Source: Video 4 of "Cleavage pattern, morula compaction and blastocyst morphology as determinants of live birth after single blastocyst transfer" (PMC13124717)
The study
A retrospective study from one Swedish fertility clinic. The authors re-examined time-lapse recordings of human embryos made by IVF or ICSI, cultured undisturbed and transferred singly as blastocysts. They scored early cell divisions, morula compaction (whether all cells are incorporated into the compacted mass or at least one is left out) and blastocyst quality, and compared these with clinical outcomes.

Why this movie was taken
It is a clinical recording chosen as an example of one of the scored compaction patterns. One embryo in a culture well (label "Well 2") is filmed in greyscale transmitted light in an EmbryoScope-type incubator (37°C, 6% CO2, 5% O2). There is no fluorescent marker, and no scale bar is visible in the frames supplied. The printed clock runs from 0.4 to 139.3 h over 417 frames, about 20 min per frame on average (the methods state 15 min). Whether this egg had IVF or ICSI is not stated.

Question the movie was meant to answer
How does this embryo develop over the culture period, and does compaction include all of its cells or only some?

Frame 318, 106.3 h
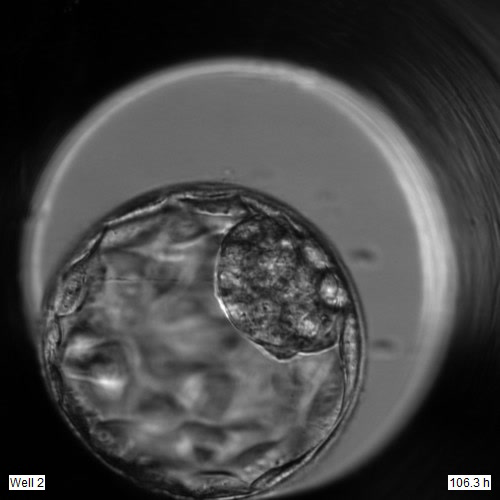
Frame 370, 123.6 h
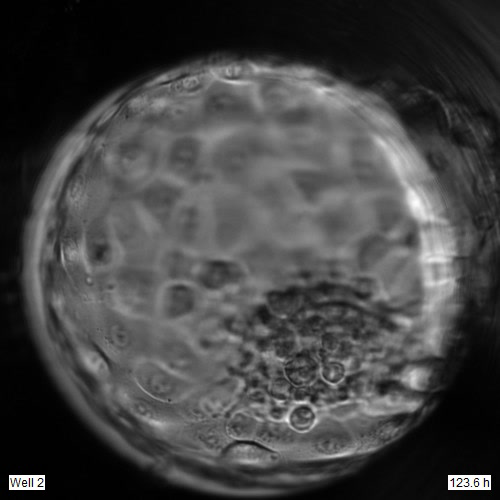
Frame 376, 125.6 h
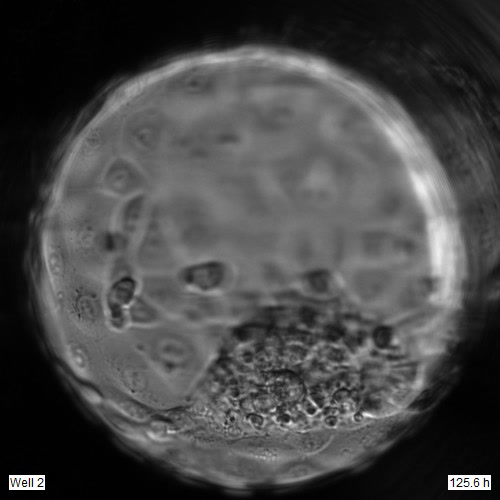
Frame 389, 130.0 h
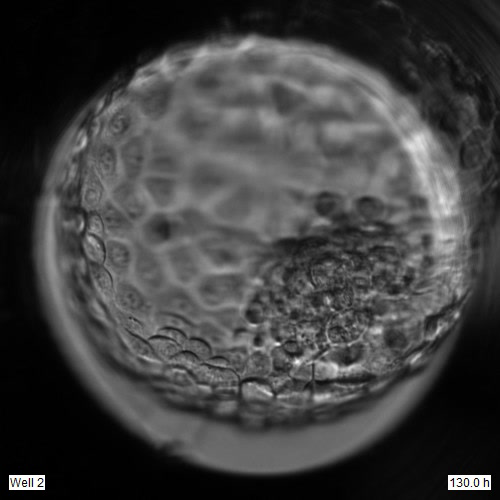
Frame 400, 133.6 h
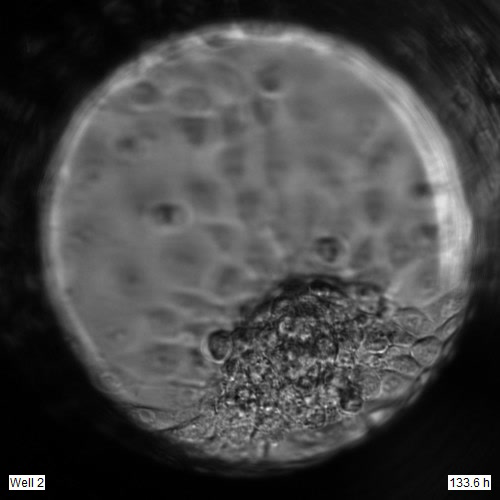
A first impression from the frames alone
The first collapse shows more rounded bodies outside the embryo than two polar bodies would explain. Seen: at 119.3 h several small rounded bodies sit on the embryo surface near a notch in its outline, with further small bodies free within the zona ring. Earlier frames show only a few tiny bodies under the zona. Established: there are normally two polar bodies, and the first may fragment. Inference: at least some could be early fragments, cells extruded during blastocyst formation, or one small cell left out at compaction that later broke up. This is the strongest remaining reason to doubt that every cell was included.

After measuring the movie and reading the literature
Hidden cell fragments appear when the blastocyst collapses
When one human blastocyst suddenly shrank, at least three small bodies showed between it and its shell; similar bodies were already outside the cells before and during compaction, so old fragments explain them better than a whole cell left out, though no single body could be followed from one time to the other.

The test that would settle identity, following each body back or staining it, could not be done: tracking was tried and failed. What follows is one collapse in one embryo.

The observation holds. Between 118.3 and 119.0 h the blastocyst pulls away from its zona, losing about 66% of its volume by hand-drawn outlines, and at least three small round bodies, with others unresolved, appear at a notch beside the inner cell mass. The clearest is about 7.5 um across if the zygote is taken as 112 um. The same edge measure gives almost nothing in empty medium or empty perivitelline space. A milder shrinkage at frames 344-347 exposed none. A 16 um dome may still be trophectoderm, and the free bright dot may be debris on the outer zona.

The interpretation is partly supported. Of its three options, early fragments fit best. Similar bodies lie over the top blastomere from frame 224, before compaction, and at least three sit outside the compacting mass at frames 254-264. Fragments are present from the second division. No cell-sized body is seen outside the mass at frames 250-264, while Video 5 shows excluded cells plainly at compaction. Thus the bodies are weak evidence against full compaction. The volume argument is limited: five 13 px bodies equal 2% of a large blastomere but 10% of a small one, and up to about 30% if the dome counts. Continuity is inferred, because the bodies are lost after frame 270, when the space closes and the embryo is moved. Fresh shedding near the hatching side remains a real rival, since a domed region lies there one frame earlier.

No other movie repeats it: 0 of 3 independent movies, from sampled frames. Videos 2 and 4 are pixel-identical in 417 of 417 frames, yet captioned direct unequal cleavage and fully compacted morula. The second division does look like two cells becoming about five, and the paper reports that only 2.1% of such embryos fully compact. This duplicated example matters more to readers than the bodies.

The paper's two figures and its supplement show nothing of them, and collapse and fragmentation were not scored. The biology is known: hidden fragments around expanded bovine blastocysts and debris in human zonae after hatching.

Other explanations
1. Fresh trophectoderm blebs or shed cells near the hatching side (about 22%). For: in frame 355 a large domed region with a fine filament lies by the notch, and in 356 the cluster lies beside a similar filament; the embryo herniates on that side at 360-363; the dome in 357 may still be epithelium. Against: the clear sphere stands off the surface and keeps its shape for about 20 min; similar bodies existed earlier.
2. A cell excluded at compaction or extruded later that broke up (about 13%). For: the identical Video 2 is captioned as direct unequal cleavage, 2 to 5 cells, a pattern whose cells are often excluded; the volume limit is weak for a small cell plus the dome. Against: no cell-sized body seen outside the mass at frames 250-264, while Video 5 shows excluded cells plainly at that stage. One focal plane only.
3. Polar bodies or outer-zona debris alone (about 5%). Possible for the bright dot and dark body; the cluster touches the embryo and has at least three bodies. Some could be polar-body fragments: small bodies lie beside the large polar body at frame 48.

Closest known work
Nearest: PMC7813684 (opened by passages). Bovine expanded blastocysts; over 42% had cells or fragments in the perivitelline space, hard to see until embryo and zona were separated. Same phenomenon; differs in species and in mechanical rather than spontaneous separation.
PMC8356461 (opened by passages): human blastocysts leave debris in the zona after hatching; genotyped. Same material class, seen after hatching.
PMC10310642 (opened by passages): human arrested cells/debris left in the zona; 18 of 21 groups abnormal. Laser hatching; source of the debris not confirmed.
PMC9883889 (opened by passages): human time-lapse; separates exclusion from extrusion and blastomeres from large fragments by nucleus or relative size.
PMC13059644 and PMC6993169: abstract openings only.
Left as new: only one human example seen during a spontaneous collapse, which is an illustration rather than a finding.

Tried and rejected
Area mask of the collapse (included the zona). Ellipse at frame 354 in a check (misplaced; redone). Hough circles (few hits, false hits in texture). Ring fitting on bright or half-hidden bodies (wrong circles). Back-tracking from 356: bodies visible to frame 270, then lost. Mild shrinkage at 344-347 as an earlier exposure: no bodies resolved. Refractile clump at frames 363-367: depth unclear, not claimed as the same cluster. Video 2 as a replicate: same content. First version's claim that the volume is 'far too little for a whole cell': true for a large blastomere, weaker for a small one, now narrowed. First version's claim that Video 5's cells are hidden by expansion: they stop being separately visible, but hidden or incorporated cannot be told.

